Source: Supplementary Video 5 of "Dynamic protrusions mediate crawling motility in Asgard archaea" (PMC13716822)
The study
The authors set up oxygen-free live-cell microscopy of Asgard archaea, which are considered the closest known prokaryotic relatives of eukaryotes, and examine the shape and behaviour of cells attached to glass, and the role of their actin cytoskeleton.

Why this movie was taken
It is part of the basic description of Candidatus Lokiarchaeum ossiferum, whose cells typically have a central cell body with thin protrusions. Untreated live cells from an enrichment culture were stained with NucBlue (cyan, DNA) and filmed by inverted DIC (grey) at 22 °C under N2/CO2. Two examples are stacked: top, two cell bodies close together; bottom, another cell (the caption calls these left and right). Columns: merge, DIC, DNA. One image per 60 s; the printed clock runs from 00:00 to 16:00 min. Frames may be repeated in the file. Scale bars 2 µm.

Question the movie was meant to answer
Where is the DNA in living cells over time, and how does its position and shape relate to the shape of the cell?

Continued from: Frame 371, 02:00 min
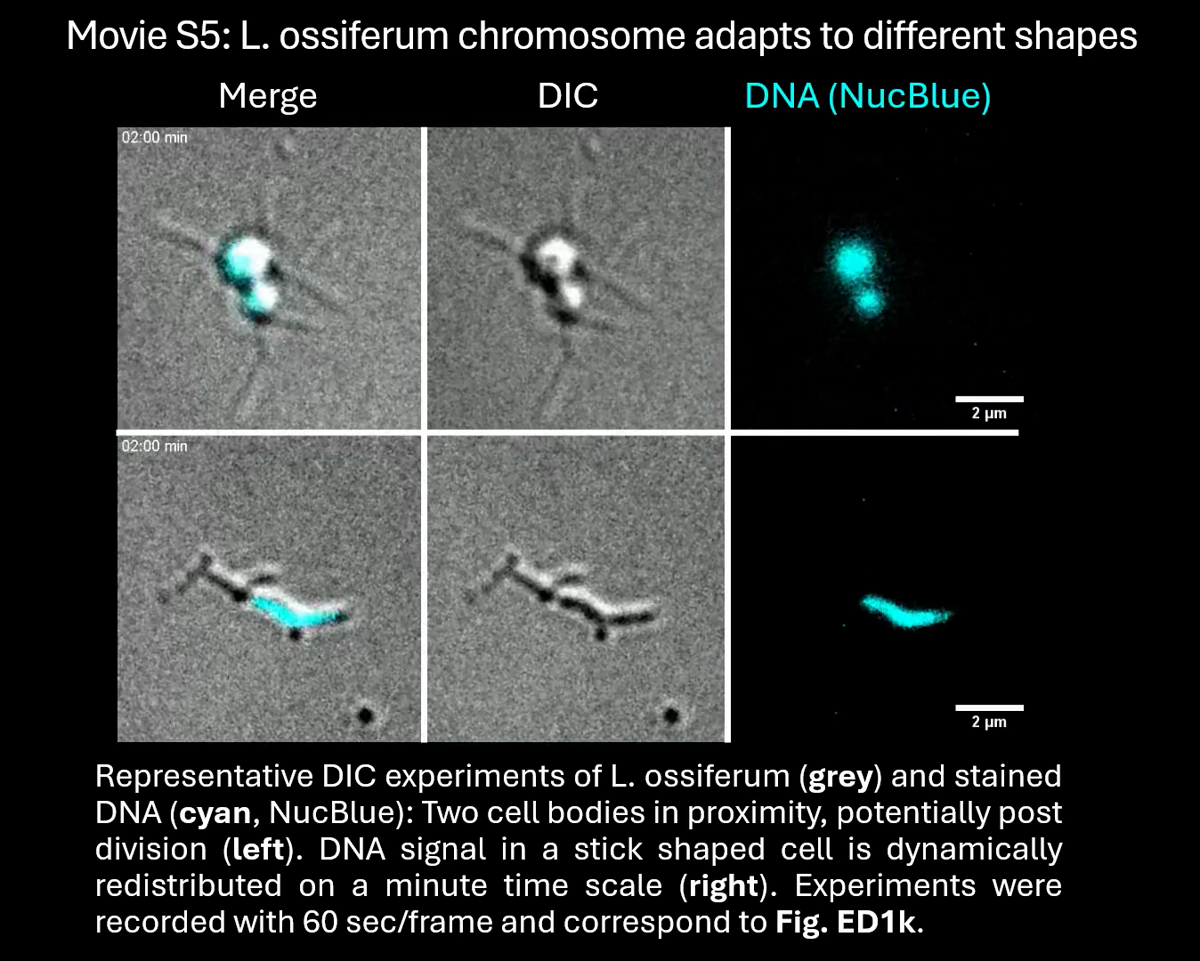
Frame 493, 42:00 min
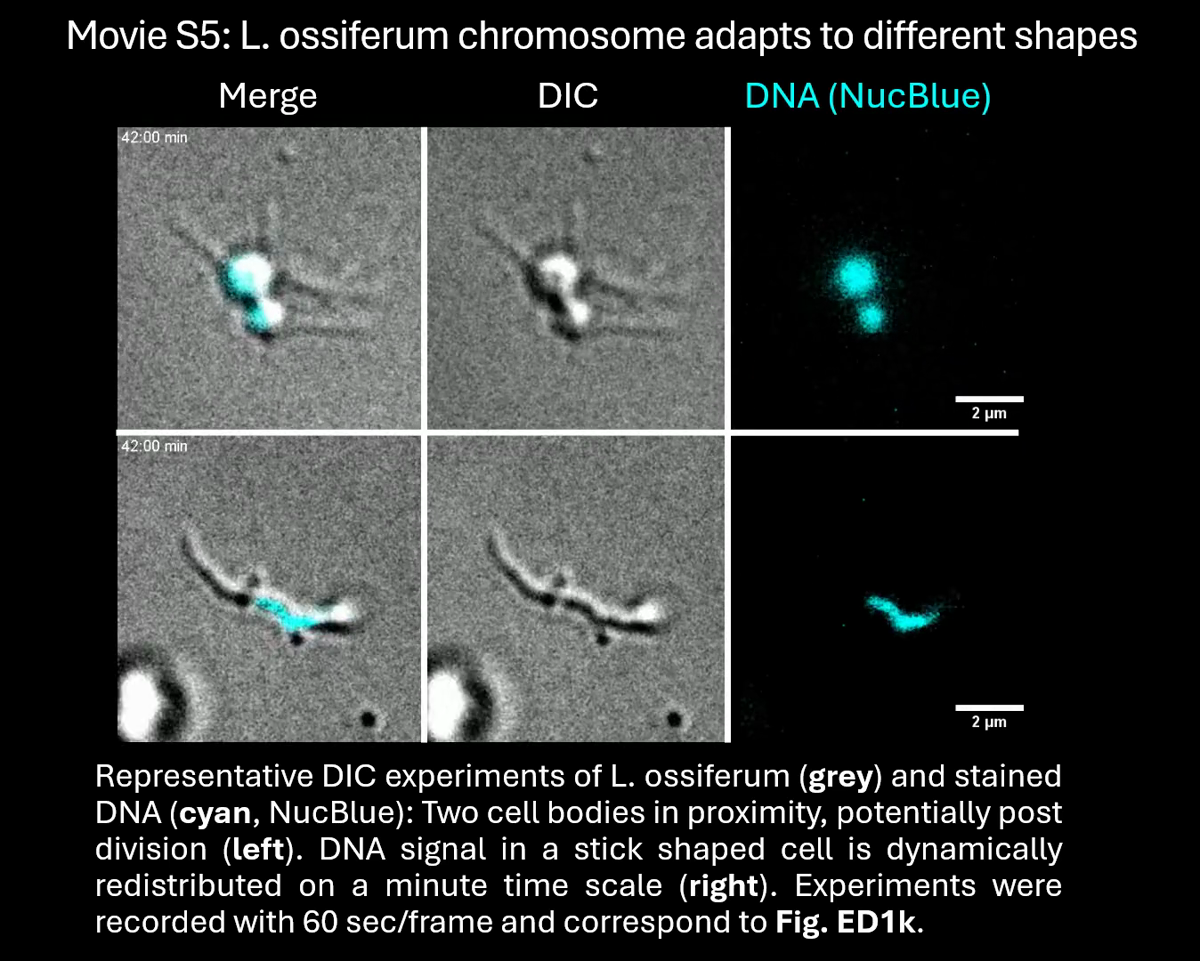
The chromosome of the stick-shaped cell recoils while its arm curls and tilts, then extends after the arm has grown out again. At 04 min the arm's end turns bright and blurred and the DNA falls from about 2.9 to 2 µm or less, so tilt out of focus probably accounts for part of the shortening. Through 22 min the arm alternates between hooked, blurred and straight. The DNA ends at the base of the hook at 08 and 15 min, but at 12 min it runs along the outstretched arm, so the bend is no lasting barrier. At 25 to 26 min a slender, DNA-free arm shoots out beyond the DNA, which stays near 2 µm, and by 28 to 29 min the DNA has spread to about 3 µm along it. Here the cell again makes the space first. By 35 min the arm tip has retracted almost to the end of the DNA, which has barely moved, so filling to the tip need not mean DNA advance. At 42 min a faint DNA haze runs into a bright, blurred arm end, so part of this shortening is probably tilt.

The DNA's other end moves only about half a micrometre, and the opposite arm stays DNA-free even when long. A loose anchor or a block at the junction therefore remains possible.

The paired bodies swing about 1 µm together by 22 min and return by 29 min, supporting attachment; both DNA masses stay separate.

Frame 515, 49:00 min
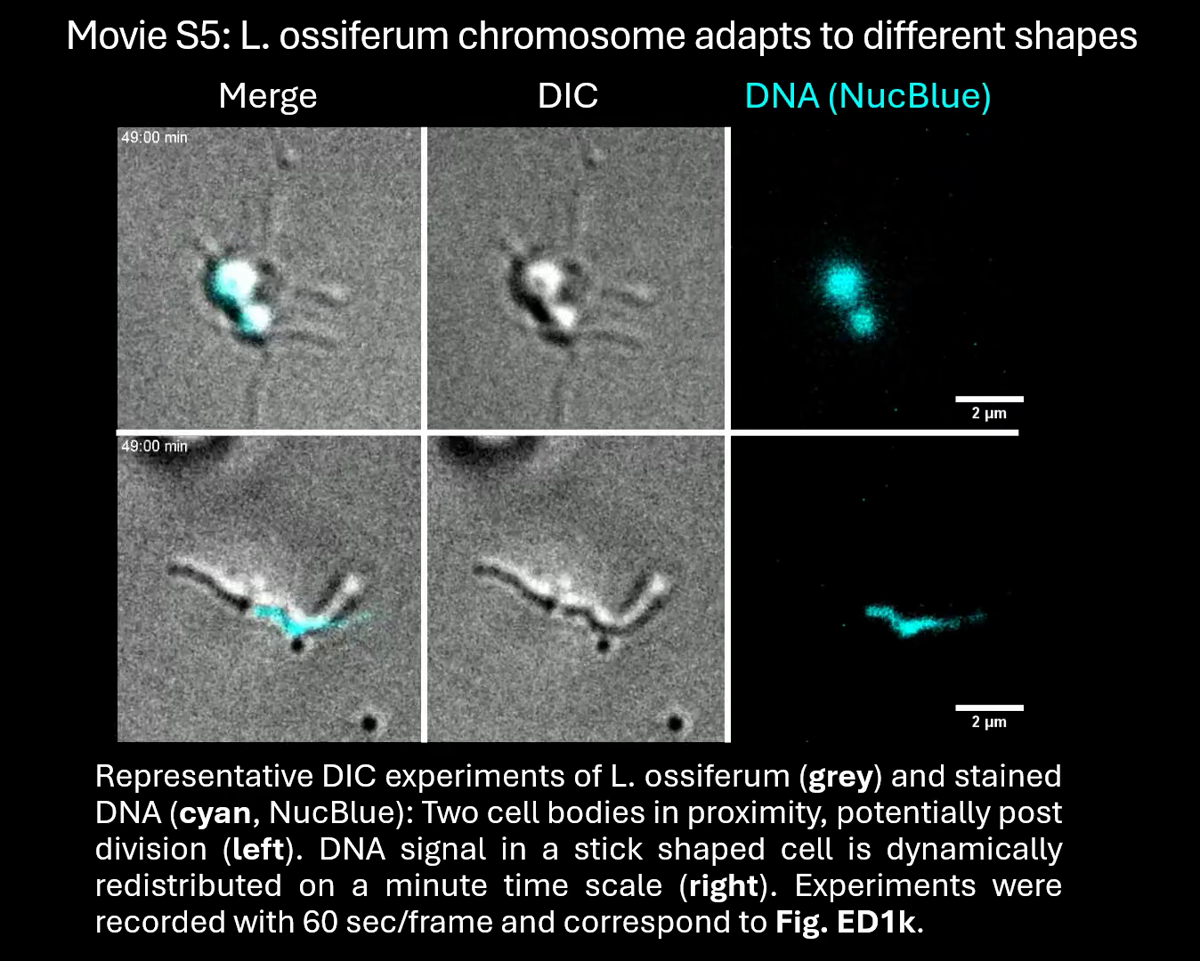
The stick-shaped cell keeps the part of its chromosome near the junction in place, while the part in the DNA-bearing arm changes length almost every minute. The DNA reaches about 3 µm with a faint tail at 43 and 45 min, shortens to roughly 2 µm at 46, and extends to about 3.5 µm by 48 to 49 min. The proximal cell segment also stays put, so it is probably attached to the glass while the distal arm swings freely, by thermal motion, flow or actin activity. Tilting probably contributes to the apparent shortening.

At 43 and 49 min the DNA tail lies outside the arm's outline. The arm probably swung between the DIC and DNA exposures, which weakens my earlier "space first" order and the stops at bends as evidence for a barrier. The opposite arm bends but stays DNA-free.

The smaller paired body extends a long, DNA-free protrusion. Both DNA masses blur at 45 to 47 min, then reappear round at unchanged spacing, supporting defocus rather than fusion.

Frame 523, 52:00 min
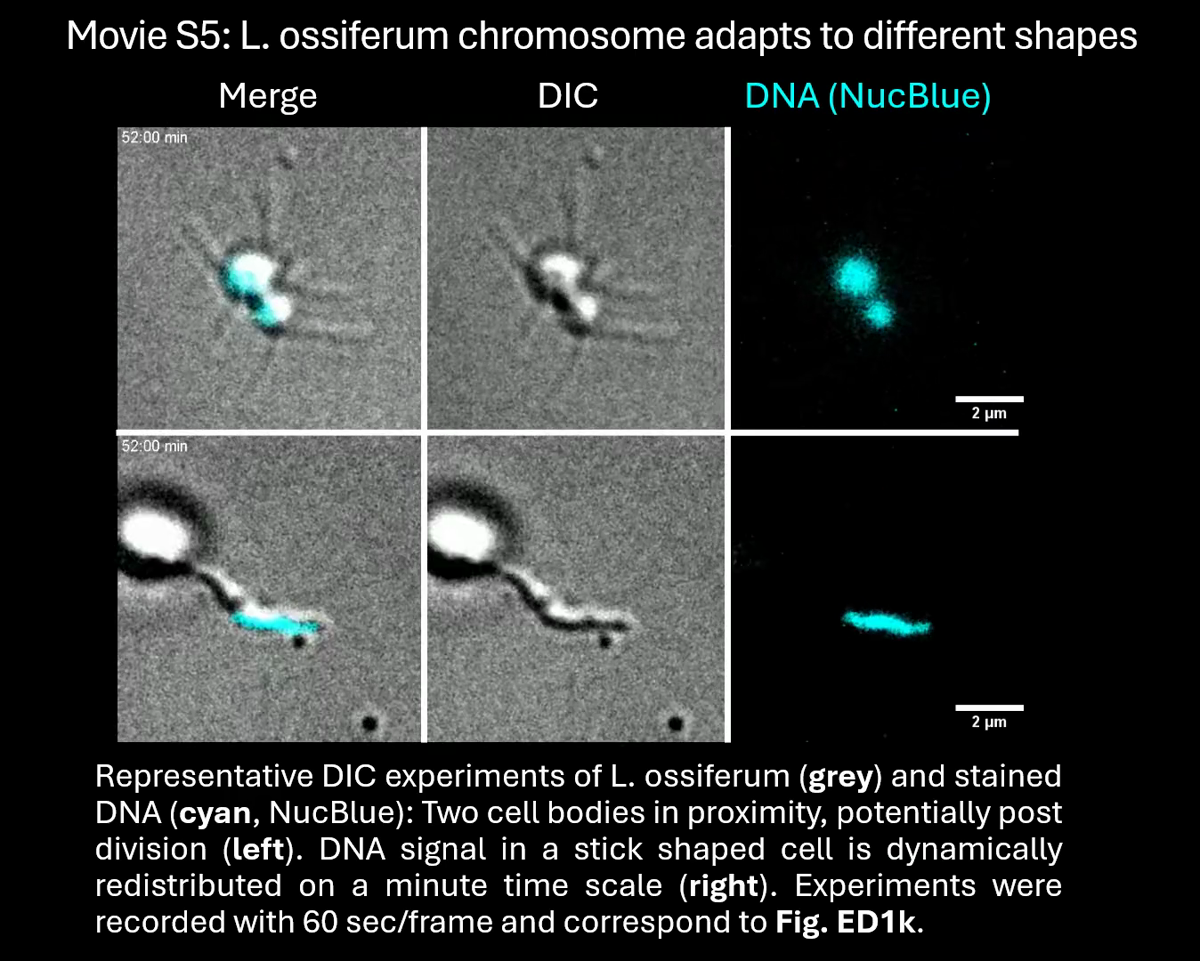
The chromosome of the stick-shaped cell appears confined to the kink at 50 min, runs along the arm a minute later, and then shifts as a shorter rod. At 50 min the DNA seems only about 2 µm long, with at most a faint haze beyond the arm's outline. By 51 min it reaches about 3.7 µm and follows the arm nearly to its tip, where a small spot looks detached, probably a dim link. Such a rapid jump suggests that the DNA was already in the swinging arm but blurred, more than that it crossed a barrier.

By 52 min the arm has straightened and lost about 1.6 µm of apparent length, and the DNA is a 2.5 µm rod ending near its tip. Its proximal end has moved about 0.6 µm toward the DNA-free arm, so the proximal hold I described is loose at best. A large drifting particle now overlaps that arm's tip and may have pushed or tugged the cell.

The paired bodies shift about 0.4 µm together with their DNA spacing unchanged, again supporting attachment.

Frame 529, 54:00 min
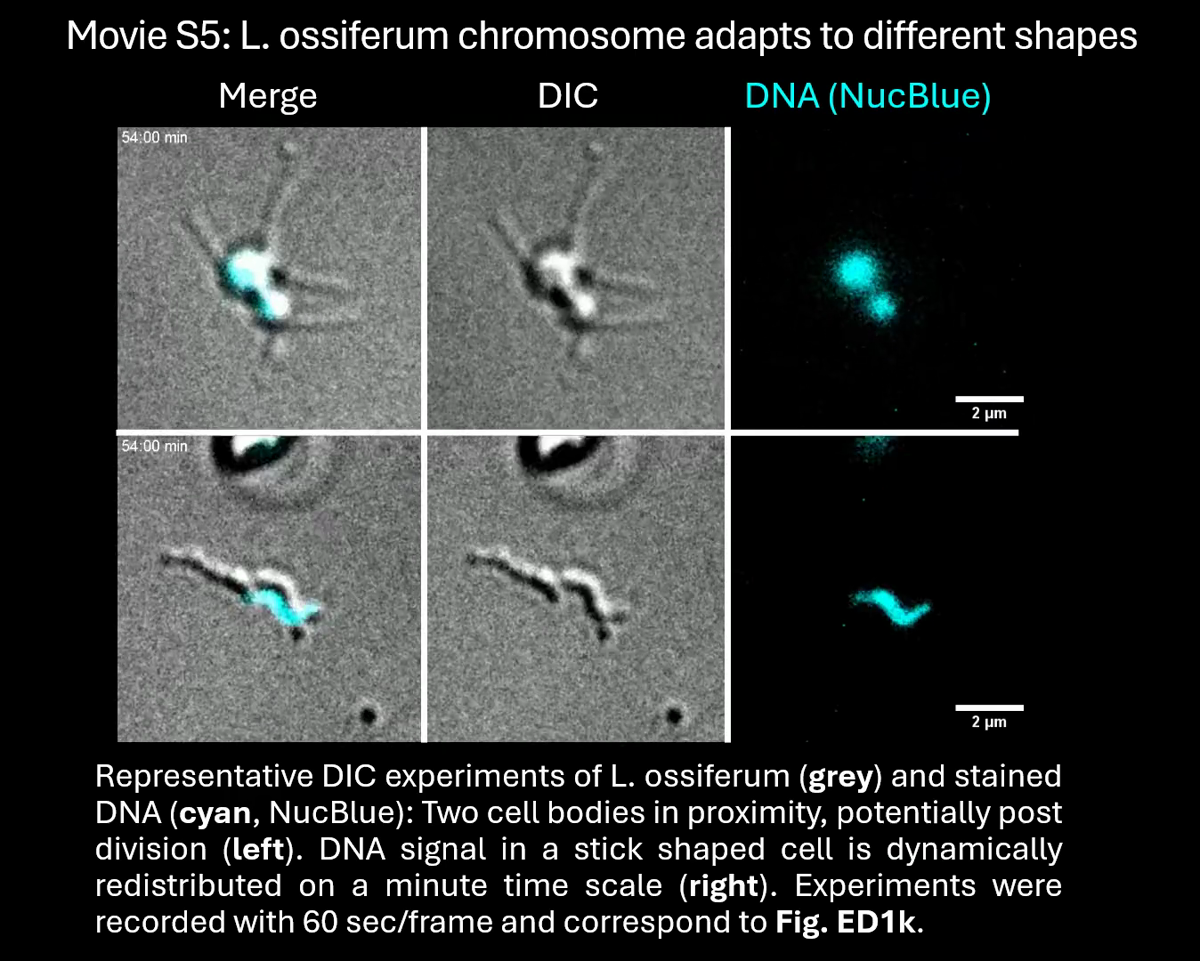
The chromosome of the stick-shaped cell bends with its arm without stretching much. At 53 min the DNA is still a nearly straight rod about 2.5 µm long. By 54 min the arm has buckled into a wave and the DNA traces an S through it, with its ends slightly closer together but its length along the curve still about 2.5 to 2.7 µm. Bending alone can therefore change the chromosome's shape, as expected of a flexible polymer confined in a flexible cell; what bends the arm is not visible.

The drifting particle has left the cell by 53 min, yet the DNA's proximal end stays close to its 52 min position, so continued contact is not needed to hold it there. The opposite arm, now visible again, is nearly 3 µm long and still DNA-free. A probably identical object near the cell at 54 min carries NucBlue signal, so "particle" may be a DNA-containing aggregate or autofluorescent debris.

The larger paired body's long protrusion swings within a minute, while both DNA masses keep their shape and spacing.

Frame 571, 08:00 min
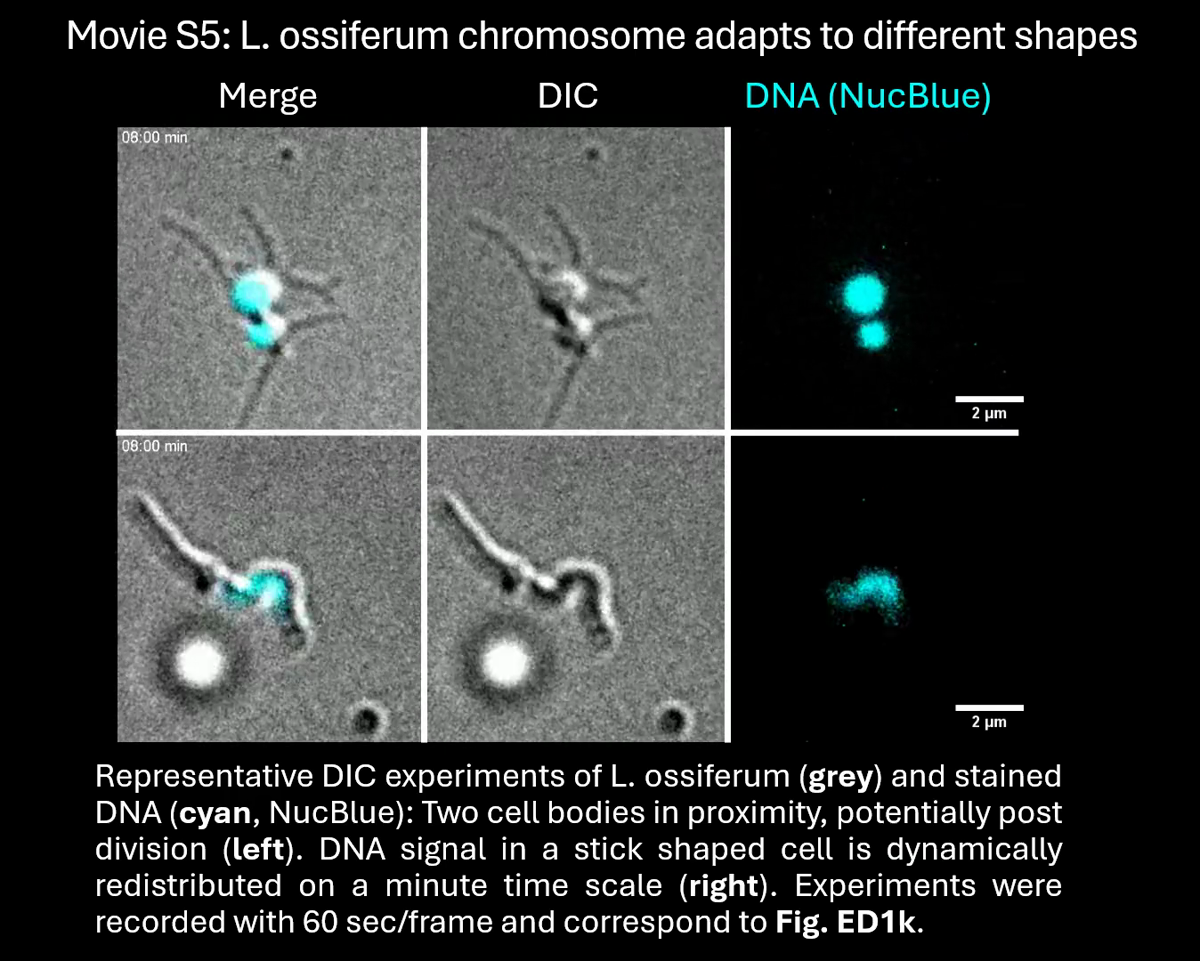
The chromosome of the stick-shaped cell contracts into a plump spindle while the opposite arm grows long, then draws out again as that arm shortens. The S-shaped DNA is still about 2.7 µm long at 56 min and becomes a 2 µm hook by 58, as the arm beyond the attached knob disappears. By 00 min the opposite arm is more than 5 µm long, and the DNA is only about 1.6 µm long but nearly 0.7 µm wide, inside a segment that is itself shorter and thicker. It narrows to a rod of about 2.4 µm by 03 min. Between 03 and 04 min the opposite arm shortens from more than 4 to about 3 µm, and in the same minute the segment buckles and the DNA becomes a zigzag of about 3 µm.

This coincidence suggests that membrane and cytoplasm shift between the two ends and that the chromosome deforms with the compartment holding it, though no flow is visible. Because the DNA thickens as it shortens and stays sharp, tilt alone is a poor explanation. Apart from a faint haze at the junction at 59 min, the opposite arm stays DNA-free. The DNA blur at 08 comes when the paired DNA masses are unusually sharp, so it reflects a shared focus shift, not decondensation.

The paired bodies shift and turn together; their DNA masses stay round, about 1.2 µm apart.

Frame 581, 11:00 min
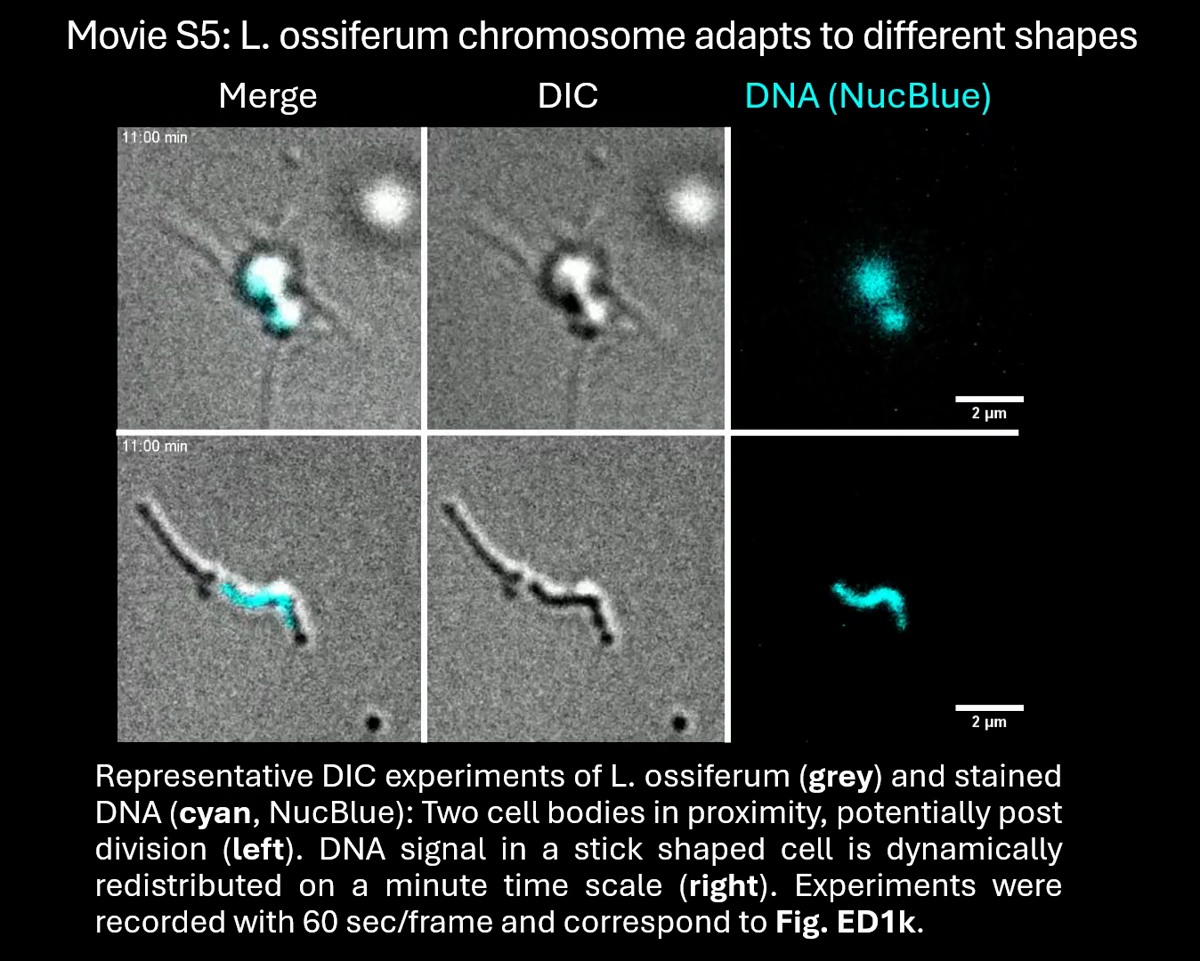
The chromosome of the stick-shaped cell keeps its length while its arm relaxes from a high arch into a shallower wave. By 10 min its DNA is sharp again, a zigzag of about 3 µm along the curve as at 06 min, which confirms that the blur at 08 was motion or focus. By 11 min the bends have softened but the length is still about 2.9 µm. The arm tip stays within about 0.2 µm, so the tip is perhaps briefly stuck and the slack is taken up behind it, by contraction, by cytoplasm moving elsewhere or by tilting. The DNA stops less than about half a micrometre from the tip, while the roughly 3 µm opposite arm stays DNA-free. A faint thread meets or overlies the tip at 10 min and is gone by 11 without an obvious change in the DNA.

The paired bodies move about 0.5 µm and turn together, their DNA centres still 1.2 to 1.3 µm apart. Their DNA and protrusions fade and blur together, so defocus is likelier than decondensation or retraction.

